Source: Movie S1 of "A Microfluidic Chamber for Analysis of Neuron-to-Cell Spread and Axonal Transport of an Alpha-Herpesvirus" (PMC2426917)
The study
The authors culture rat superior cervical ganglion neurons in a chamber whose cell-body compartment is joined to an axon compartment by microgrooves (450 µm long, 10 µm wide). They use it to study how pseudorabies virus spreads between neurons and other cells and travels in axons.

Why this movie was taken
It shows live imaging of virus parts in axons inside the microgrooves. Only the cell-body compartment was infected, with PRV181, which carries two fusion proteins: mRFP-VP26 (red, capsid) and GFP-VP22 (green, outer tegument, a layer outside the capsid). Red and green at the same place look yellow. No detector cells were plated in the axon compartment. Single narrow panel, Leica SP5 confocal, both colours excited simultaneously, 11 to 14 h after infection, acquired at 4 frames/s; many frames in the file are repeats. No clock or scale bar is visible in the two frames checked, and the text does not say which end of the strip faces the cell bodies.

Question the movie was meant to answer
How do the capsid and outer tegument signals move along axons, in which directions, and together or separately?

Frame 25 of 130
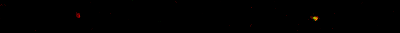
Sympathetic neurons infected only at their cell bodies send virus particles into axons threading the microgrooves, so particles here most likely are progeny assembled in the cell body 11 to 14 h after infection. Axonal microtubules point their plus ends outward: kinesins carry cargo toward the terminal and dynein carries it back. In other work on pseudorabies virus, outgoing capsids travel with outer tegument, probably as enveloped virions inside transport vesicles, whereas entering capsids shed VP22 before moving toward the nucleus. The two fusion proteins test this: mRFP-VP26 marks the capsid and GFP-VP22 the outer tegument, so their moving together would mean the particle travels with its tegument attached.

At this moment the axons hold few particles. One bright punctum carries VP26 and VP22 together, as expected for a tegumented particle or a small cluster of them. Far along the groove, a dimmer punctum shows VP26 without detectable VP22; it could be a capsid lacking outer tegument, or one whose GFP falls below detection. Fainter VP26-channel specks are too weak to call particles. The axons are unlabelled, so whether the two puncta share one is unknown, and a single frame cannot show whether either is moving.

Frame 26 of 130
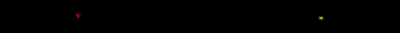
The axon is carrying the dual-labelled particle along the groove: VP26 and VP22 have shifted together by about the particle's own width, away from the VP26-only punctum. That second punctum did not measurably move with it, so the shift is not drift of the whole field. The capsid has therefore kept its outer tegument through this step, as expected if both ride as one cargo, probably an enveloped virion inside a vesicle. A motor-driven run along microtubules is the likely cause, since a vesicle this size should diffuse little in a fraction of a second, but one step cannot prove a sustained run. Kinesin would be the motor if this direction leads to the terminal, dynein if it leads back to the cell body; the groove's orientation is unknown.

The VP26-only punctum shows slightly more VP26 yet still no detectable VP22. It may be a capsid lacking VP22 or a particle whose GFP is too dim to see. A quarter of a second is too short to tell a stalled capsid from one creeping slowly, so its state of transport is open.

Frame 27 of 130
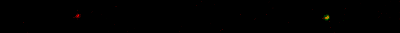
The axon keeps moving the tegumented particle the same way: VP26 and VP22 advance together along the groove by another step of about the particle's own width. Two successive steps of similar size in one direction strengthen the case for a motor-driven run along microtubules, because diffusion would give smaller steps that often reverse. Two steps are still a short record, and the groove's unknown orientation leaves kinesin and dynein both possible.

VP26 now looks like two close spots within a broader patch of VP22. The cargo could hold more than one capsid, but a dim particle moving during the scan could give the same pattern, so this is not evidence of capsid and tegument separating.

The VP26-only punctum has dimmed slightly and still lacks detectable VP22, so its earlier VP26 increase was probably flicker. It moves far less than the tegumented particle, with at most a slight shift the other way that is within its changing outline, so it is not in a fast run; slow transport cannot yet be told from rest.

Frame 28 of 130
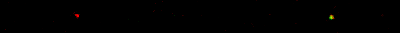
The axon is sustaining the tegumented particle's run: it has taken a third step in the same direction along the groove, again roughly its own width, with no pause or reversal. Such regular progress is what a processive motor on a microtubule would produce, and diffusion now looks an unlikely explanation. VP26 and VP22 still advance as one body, so the capsid keeps its outer tegument during transport, consistent with a virion carried inside a vesicle.

Within the particle, VP22 now sits toward the trailing side and VP26 toward the leading side. In the previous frame VP26 also reached the trailing side, so this offset is not a steady lag and does not show tegument peeling off. The VP26 peaks have also rearranged, which could mean a tumbling cargo with more than one capsid, or just noise in a moving, dim signal.

The VP26-only punctum brightens again and has now edged about a fifth of its width in the direction opposite to the tegumented particle since the run was first seen. That is small beside its flicker, but it has the same sign in each step, so slow transport is as possible as rest.

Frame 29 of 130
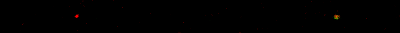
The axon carries the tegumented particle on without a pause: it makes a fourth step of about its own width in the same direction, so one motor type probably remains in control, with no sign of a switch between kinesin and dynein. Which motor that is still depends on the groove's orientation.

VP22 is dimmer than a moment ago, and VP26 now dominates the particle's centre. No VP22 signal remains at the position just left, so the dimming does not look like tegument being shed as a visible piece. A change in focus as the cargo moves or turns, or noise in a fast two-colour scan, is more likely. The offset has also changed, with VP22 now mostly along one flank instead of the trailing side, which supports reading it as rearrangement or noise within one moving cargo.

The VP26-only punctum, still without detectable VP22, edges a little further the opposite way. Its displacement is tiny beside the tegumented particle's run, so if a motor is moving it, it does so far more slowly.

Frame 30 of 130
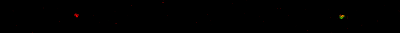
The axon transports the tegumented particle through a fifth step of about its own width in the same direction. The nearly constant step size suggests that its motors are meeting no visible obstacle and that no opposing motor has taken over, although very brief pauses between frames would be missed.

VP22 and VP26 are back near equal balance, but mainly because VP26 has dimmed; VP22 itself is almost unchanged. Each label thus rises and falls separately from frame to frame, which suits focus, turning or scan noise, and the VP22 level lies within the range already seen earlier in this run, so it gives no sign of lasting tegument loss. VP22 again lies mainly along the same flank, so that offset may be more than random noise. It could reflect two or more virus particles of unequal VP22 content in one cargo, or a slight misalignment between colour channels; a single virion is too small for its layers to be resolved this way.

The VP26-only punctum has crept a little further the opposite way. Over these five steps it has covered about a third of its width while the tegumented particle travelled about five of its own. The small shifts all point the same way, so slow transport of this capsid now looks more likely than rest.

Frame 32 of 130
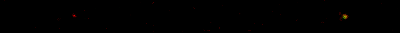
The axon is still moving the tegumented particle the same way, but more slowly: it covers only about half its own width over two frames, and the second step is shorter than the first. The motor may be pausing, meeting an obstacle or being opposed by other motors on the cargo; two short steps cannot distinguish these. VP26 and VP22 still advance together, so slowing has not separated capsid from outer tegument. VP22's offset toward one flank first widens, then shrinks as the overlap becomes fuller, but it keeps to the same side. A small fixed channel misalignment with noise on top therefore remains as possible as unequal VP22 content within the cargo. The faint VP26 fringe around the particle is no stronger than background specks.

The VP26-only punctum moves further the opposite way in both steps, by nearly half its width in total and faster than before. This adds to its earlier creep and favours slow transport in the other direction, possibly in another axon. A backward slide of the whole field could mimic it and would also make the tegumented particle seem slower, so drift is not excluded by this pair alone. It is also shrinking and dimming, so flicker could contribute. VP22 remains undetectable there.

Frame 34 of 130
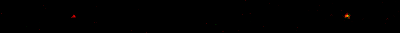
The axon still moves the tegumented particle the same way at a slow pace: it covers only about a third of its width over two frames. Any difference between the two steps is too close to the particle's changing outline to call a restart. Continued creep without reversal suggests that the original motor still has the advantage, probably against drag, an obstacle or opposing motors, rather than a full detachment.

VP26 and VP22 stay on one body. Both dim first, VP26 more strongly, and then VP26 brightens on the trailing side with VP22 toward the front. Simultaneous dimming and recovery fit a cargo passing briefly out of focus or scan noise. Earlier, VP22 sat behind, so the reversed order also favours a turning cargo or noise over tegument peeling away.

The VP26-only punctum broadens, then becomes compact and bright again almost in place. It neither gains clearly on its earlier opposite creep nor gives that ground back, so its slow movement may have paused. VP22 remains undetectable there.

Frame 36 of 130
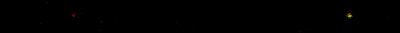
The axon keeps moving the tegumented particle the same way at its reduced pace, now in two nearly equal steps of about a quarter of its width each. This steadiness means the slow phase has lasted six frames without a stop, reversal or return to the earlier pace. A motor advancing against continuous resistance, such as drag in a crowded stretch of axon or opposing motors on the same cargo, therefore looks more likely than one brief pause, although stop-and-go between frames would look the same.

VP26 and VP22 still overlap at the core, so capsid and outer tegument remain together. VP22 is relatively stronger again, and VP26 has moved from the trailing to the leading side, reversing the last arrangement. With no lasting order, this fits a turning cargo or scan noise.

The VP26-only punctum broadens, then shrinks and dims around a fixed position, so its opposite creep remains paused. It has not slipped back from the ground covered earlier, as random jitter about one point would make it do. VP22 remains undetectable there.

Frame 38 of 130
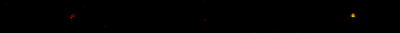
The axon now moves the tegumented particle unevenly: it advances about half its width in the same direction, then almost stops. I had read the slow phase as steady creep against continuous resistance, but this contrast makes stop-and-go transport more plausible, with motors briefly stalling at an obstacle, detaching or being balanced by opposing motors. One near-stop cannot tell these apart, and without a reversal there is still no sign that an opposing motor has taken over.

VP22 trails VP26 during the larger step, then the two overlap through most of the particle as it nearly stops. Motion during the scan may therefore contribute to the offset, although turning or noise could too. The recovered overlap again argues against outer tegument leaving the capsid.

The VP26-only punctum becomes compact, then breaks into faint spots while moving on in the opposite direction by about a third of its width. Its creep has thus resumed after the pause, and its total travel since the first frame now exceeds its own width. That makes slow transport a better explanation than flicker. VP22 is still undetectable there.

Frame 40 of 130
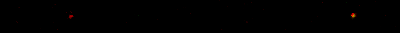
The axon has stopped carrying the tegumented particle, at least for now: over two frames it makes no net progress along the groove, and its small back-and-forth wobble is within its changing outline. Following the near-stop just before, this supports stop-and-go transport over steady creep. Holding position so closely suggests that the cargo is tethered, stalled at an obstacle or caught between balanced opposing motors, since a freely detached vesicle would probably wander more. None of these can be singled out yet, and no reversal is visible.

VP22 first dominates, then VP26 brightens on the trailing side while VP22 stays toward the front. Because this swing occurs without travel, motion during the scan cannot be its main cause, as I had suggested; noise or turning in place fits better. Neither signal leaves, so capsid and outer tegument remain together.

The VP26-only punctum becomes compact again and creeps further the opposite way in both steps while the tegumented particle holds still. A drifting field would carry both, so the punctum is moving on its own, most likely by slow transport. VP22 is still undetectable there.

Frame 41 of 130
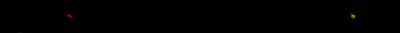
The axon holds the tegumented particle in its stall. For a third frame it makes no progress along the groove, and its small sideways shift is within its changing outline. A longer hold favours a tether, obstacle or balanced motors over a gap between runs, but does not separate them. VP26 dims while VP22 spreads, swinging the balance back without travel, and the two still share one body, so noise or turning remains likelier than loss of tegument.

The VP26-only punctum has crept the opposite way again, by roughly a fifth of its width. Since the first frame it has covered more than one and a half times its width, about a tenth of the tegumented particle's speed during its run. Flicker about a fixed point should not keep adding up in one direction, so slow directed transport, with pauses, is the better reading. Because axons entering from the cell-body side should share microtubule polarity, opposite travel would imply the opposite motor class, unless an axon turns back. VP22 remains undetectable there.

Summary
Infected sympathetic neurons assemble new virus in the cell body, and microtubule motors probably carry it along axons in the grooves: kinesins outward, dynein back. I followed frames 25–41, about 4 s at 4 frames/s, since no frame in the file repeats another. The axon first carried a particle bearing capsid VP26 and outer tegument VP22 in a fast, regular run, about its own width per frame (frames 25–30, the first 1.25 s or so). Transport then slowed to roughly a quarter of a width per frame (30–36), became uneven (36–38) and stalled (38–41). This sequence fits a processive motor run followed by resistance, a tether or opposing motors. The stall was temporary: in the rest of the file the particle creeps on and then runs out of view the same way by about frame 64. VP26 and VP22 stayed on one body despite changing balance. A second punctum, with VP26 but no detectable VP22, crept the opposite way with a pause around frames 32–36, covering more than one and a half of its own widths in frames 25–41, about ten times slower than the fast run. It keeps to that direction through the file, so slow transport is much likelier than flicker.

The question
The movie answers it partly. Capsid and outer tegument moved together on the one clear tegumented particle: VP26 and VP22 advanced in the same direction through frames 25–38 and remained together in the stall to frame 41. No separation was visible. A VP26-only punctum crept the other way (compare frames 25, 32 and 41), also while the tegumented particle stood still, so field drift does not explain it and both directions along the groove are represented. Its missing VP22 could mean a capsid without outer tegument or GFP below the display's cut-off. Because the cell-body end is unknown, neither direction can be called anterograde or retrograde, and two particles cannot establish frequencies.

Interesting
1. The tegumented particle changed from fast run to slow advance to stall without a clear reversal, then moved on. An axonal obstacle, tether or opposing motors could cause this. I am confident of the slowing, not its cause. In the companion movie of the same virus, dual-labelled particles also alternate fast and slow stretches in one direction, so intermittent transport is not peculiar to this particle. Labelling mitochondria and microtubules, or acutely inhibiting dynein, could test the cause.

2. The VP26-only punctum moved slowly against the tegumented one. It might be a capsid lacking outer tegument using the opposite motor class, or sit in an axon that turns back. I have high confidence in the motion and low confidence in its composition. Marking groove orientation, tracking many particles and swapping fluorophores would help.

3. VP26 and VP22 rearranged within the particle even while it stalled, and VP26 once looked like two spots. On average VP22 also sat slightly toward the same flank. One cargo might hold several virions of unequal VP22 content and turn in place. Confidence is low, since scan noise and a small misalignment between channels could do this. Simultaneous cameras, bead registration and correlative electron microscopy could decide.

